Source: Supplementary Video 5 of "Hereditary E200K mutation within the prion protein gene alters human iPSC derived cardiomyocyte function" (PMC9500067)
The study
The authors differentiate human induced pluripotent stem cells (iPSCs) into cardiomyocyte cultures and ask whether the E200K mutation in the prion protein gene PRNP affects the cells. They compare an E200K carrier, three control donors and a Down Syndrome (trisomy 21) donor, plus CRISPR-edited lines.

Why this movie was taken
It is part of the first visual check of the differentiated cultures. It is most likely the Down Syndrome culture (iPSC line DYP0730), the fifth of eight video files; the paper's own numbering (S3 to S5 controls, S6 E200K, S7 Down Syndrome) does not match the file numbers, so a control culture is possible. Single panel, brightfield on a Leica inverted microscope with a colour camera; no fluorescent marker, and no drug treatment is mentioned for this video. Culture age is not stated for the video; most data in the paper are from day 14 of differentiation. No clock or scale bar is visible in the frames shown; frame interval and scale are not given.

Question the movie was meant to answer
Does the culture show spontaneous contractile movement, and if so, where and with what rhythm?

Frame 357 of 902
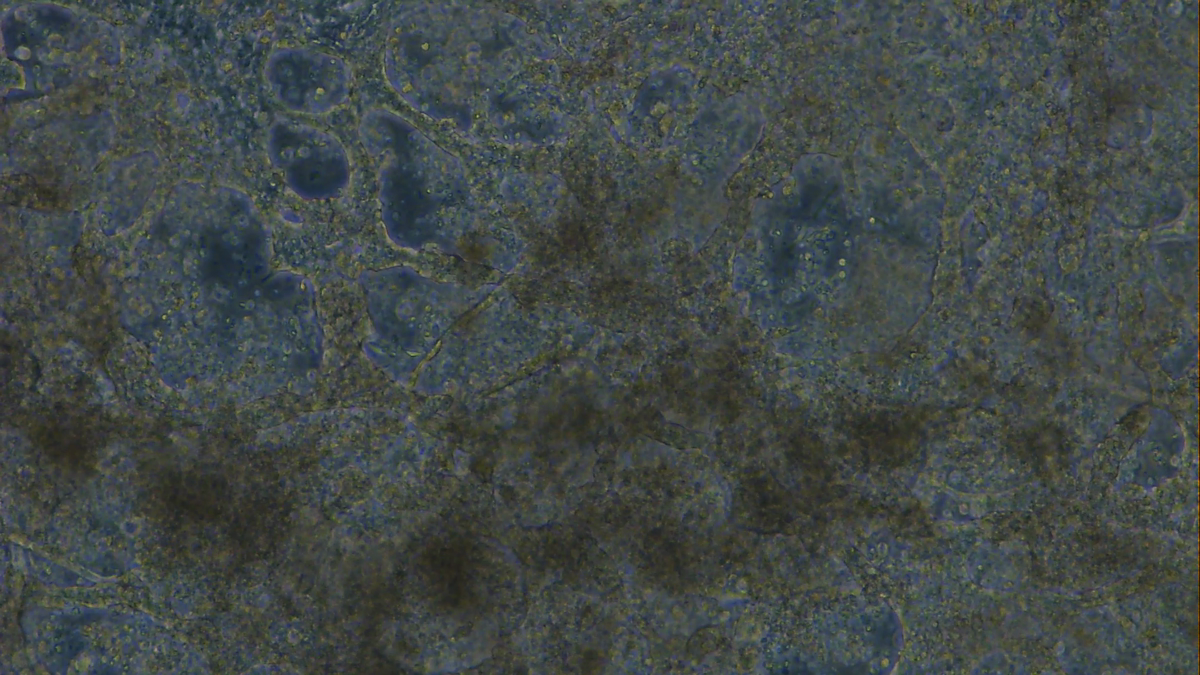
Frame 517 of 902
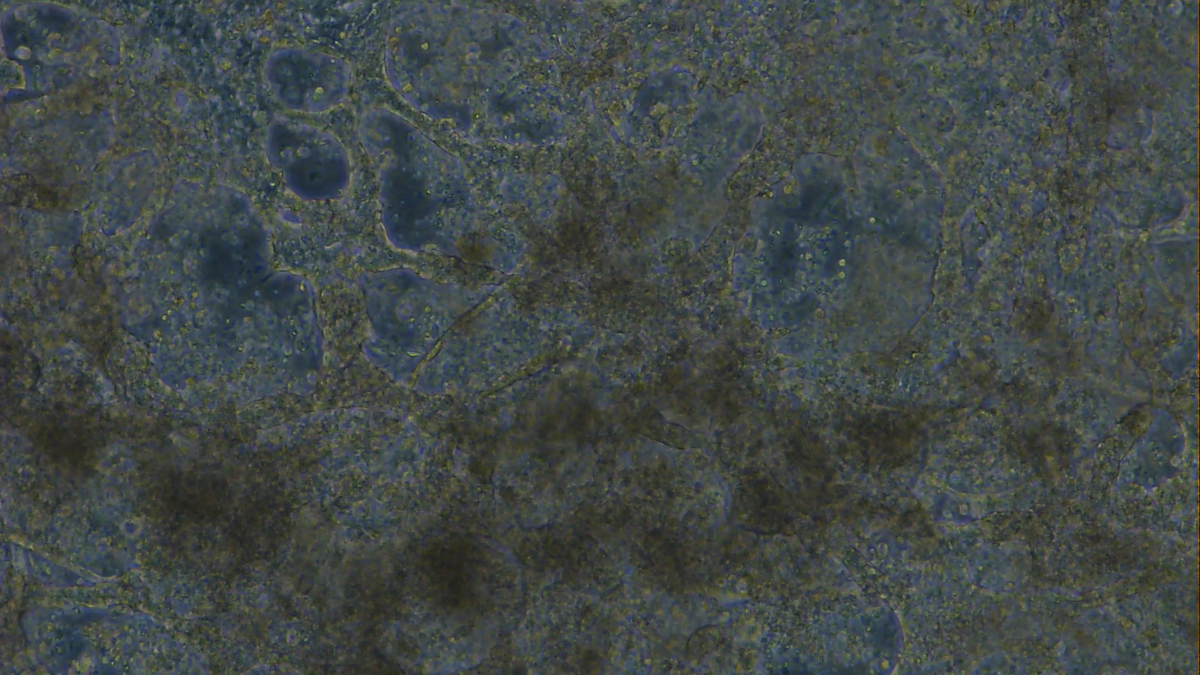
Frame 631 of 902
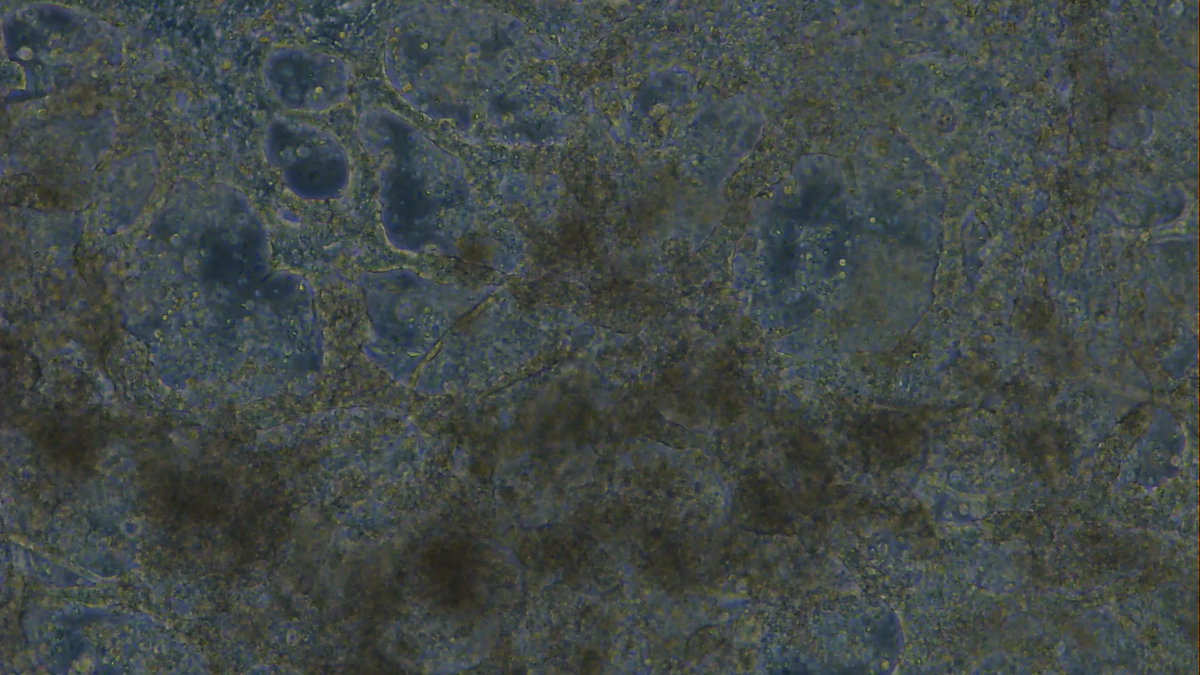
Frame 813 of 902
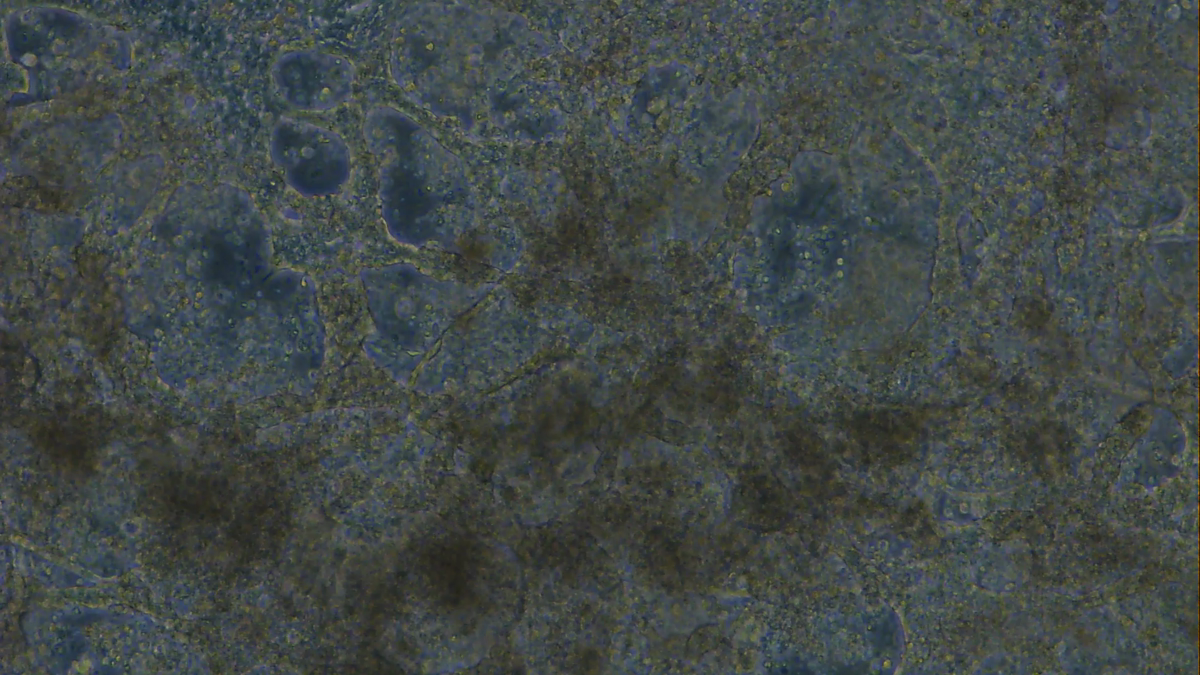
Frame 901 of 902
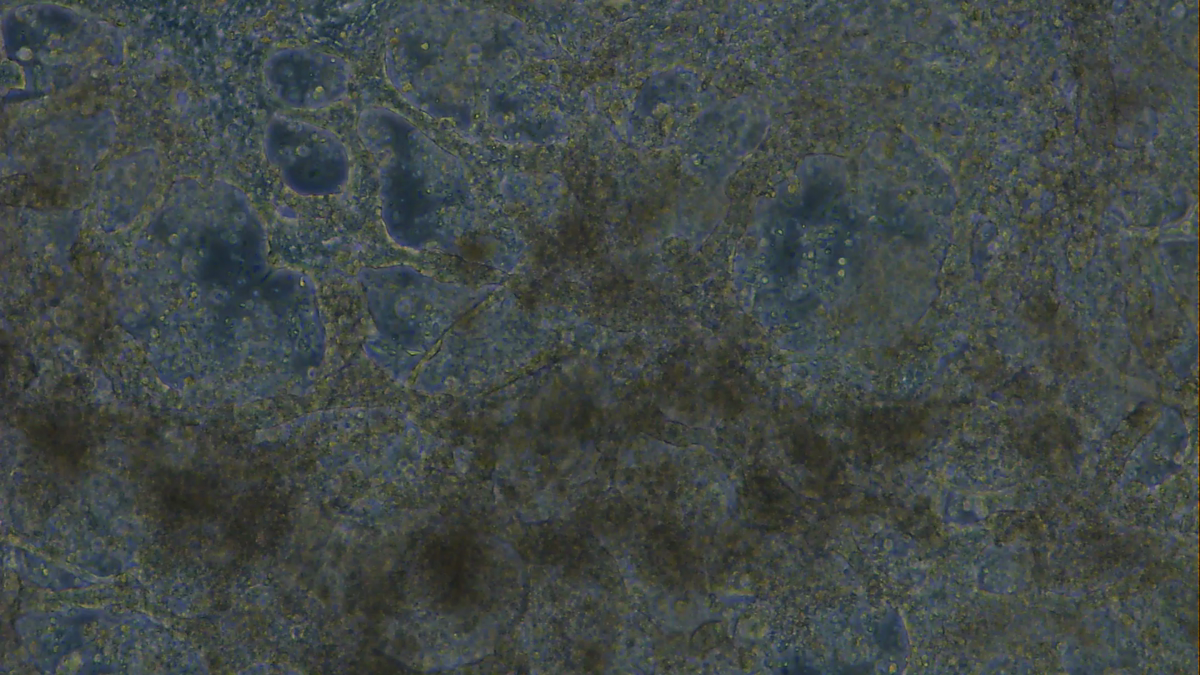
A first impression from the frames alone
Two fronts that met near the top become one front passing through: the geometry of one-way block, possibly reentry. Seen: early beats climb both flanks and end along the top edge, as two meeting fronts would; later beats run one way, upper left to top to right-hand mass. Established: losing one of two colliding fronts while the other passes through the region is the classic setting for starting reentry. Inference: after the switch, lags of 30 to almost 40 frames fill more than half to about three quarters of a 53-frame cycle, so a loop closing through the lower or off-field tissue is possible. A focal source at the upper left would look the same in this field.

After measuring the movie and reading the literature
A second pacemaker takes over the beating sheet
In one dish of heart muscle cells from a healthy donor, contractions first come from below the picture; over a few beats a second wave from the upper left pushes in further each time, then takes over, and nothing in the picture suggests that the wave is circling.

The first reader saw a real change and gave it an unlikely cause. This is one event in one movie; voltage, and tissue outside the frame, are untested.

Local shortening was timed beat by beat. At first contraction enters from the bottom edge and climbs two arms around a passive centre; a below-field focus fits 12 of 12 beats best. In the last four beats the order starts at the upper left, and an upper-left focus fits 4 of 4. The late wave is not a single front: it splits along the top and down the left flank, and ends at the lower right and right edge.

Reentry was proposed, with a test: the lower right should shorten after the right mass and before the next upper-left beat. It does, in 4 of 4 late beats. A focus at the upper left predicts this too, so other tests were needed. In 4 of 4 late beats the left arm, lower left and bottom centre shorten before the lower right, so no front returns across the lower field. A focal pattern matches the timing better than rotation about any point in the field in 4 of 4 (0.83-0.89 against 0.65-0.72), although the focal model has one more free value. And the second source came first: in beats 10, 11 and 12, along a line from the upper-left corner to the left arm, both ends shorten early and the middle late, under two smoothings. Two fronts are meeting there while the old source still drives both flanks. In beats 13-16 the times run one way. The lower right slowed from 53 to 58 frames before the switch and then waited 71.

Some results go against a clean story. The upper left also had a 57-frame interval, and its extreme corner one of 60. The last three delays from lower right to upper left are steady (22, 21, 22), as a loop would give, although the earlier ones were 44 and 28. Beat 12 as a whole still fits the bottom focus, and beat 15 fits one focus loosely. A wave entering from an off-field loop cannot be excluded.

Movie 4 kept a fixed pattern for 25 beats under the same measurement; the other four opened movies could not settle the matter.

The paper reports beating and pooled electrode values, not wave maps. Its supplement lists this file as control line HYS0103, so no disease reading is warranted. Moves of the beat origin, with a transitional state, are already described in stem-cell-derived sheets. What remains new is one well-resolved example.

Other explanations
1. One-way block then reentry within this field (about 4%). For: lower right shortens after the right mass starts (4 of 4) and 21-28 frames before the next upper-left beat, the first reader's positive criterion; steady last delays 22, 21, 22; activity fills most of the cycle. Against: a distant focus predicts the same; no return front crosses the lower field (4 of 4); rotation fits worse (4 of 4); the lower-right to upper-left delay was 44 at the first switched beat, then 28; right edge to upper left 21, 17, 12, 15 frames over about 880 px needs 42-73 px/frame against 25-33 measured; the second front appears three beats before the switch.
2. Reentry or another source wholly outside the field, entering at the upper left (about 13%). Cannot be tested. Against: no sudden rate rise (late interval about 53-55, earlier 53).
3. Stage shift, focus change or compression (about 1%). Strain ignores translation; early timings repeat to about 1 frame; the coarser pipeline shows the change too; movie 4 stays fixed.
4. Passive elastic pull distorts local times (about 2% as the whole explanation). It does occur in the centre and at the top, and contraction order need not equal electrical order (PMC7511828).

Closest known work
Nearest: PMC8920264 (opened in passages): pacemaker translocations in 2D stem-cell-derived cardiomyocyte cultures on electrode arrays, including one with a clear transitional state. Same: the beat origin moves to another place over a few beats without treatment. Differs: electrodes and statistics of quiet periods. Left as new here: only this example, with a collision zone visible for three beats in an ordinary brightfield movie.
PMC9135279 (opened in passages): software to detect such translocations.
PMC4452796 (opened in passages): rat sheets, several mostly focal activation sites in 30 s, and some spontaneous reentry (period 255 ms).
PMC7511828 (opened in passages): hiPSC-derived sheet where contraction starts at several sites although excitation spreads one way; a caution for motion maps.
PMC5684290 (abstract only): model in which the steadier cell sets the rhythm.

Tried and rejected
Whole-frame difference: dominated by compression keyframes every 15 frames. Median displacement: mixes elastic pull with contraction. Single-frequency phase maps: stretched passive tissue looks like opposite phase. Full-resolution flow on other movies stopped early; repeated at lower resolution with the main movie as positive control. In late beats the 'earliest' points at the right edge are wrap-around from the preceding beat. In the coarser pipeline the main movie's map match already varies in beats 6-11 (0.43-0.89), so it was not used to date the switch. My first wording, 'the upper left did not miss a beat', is narrowed: its corner shows one 60-frame interval.

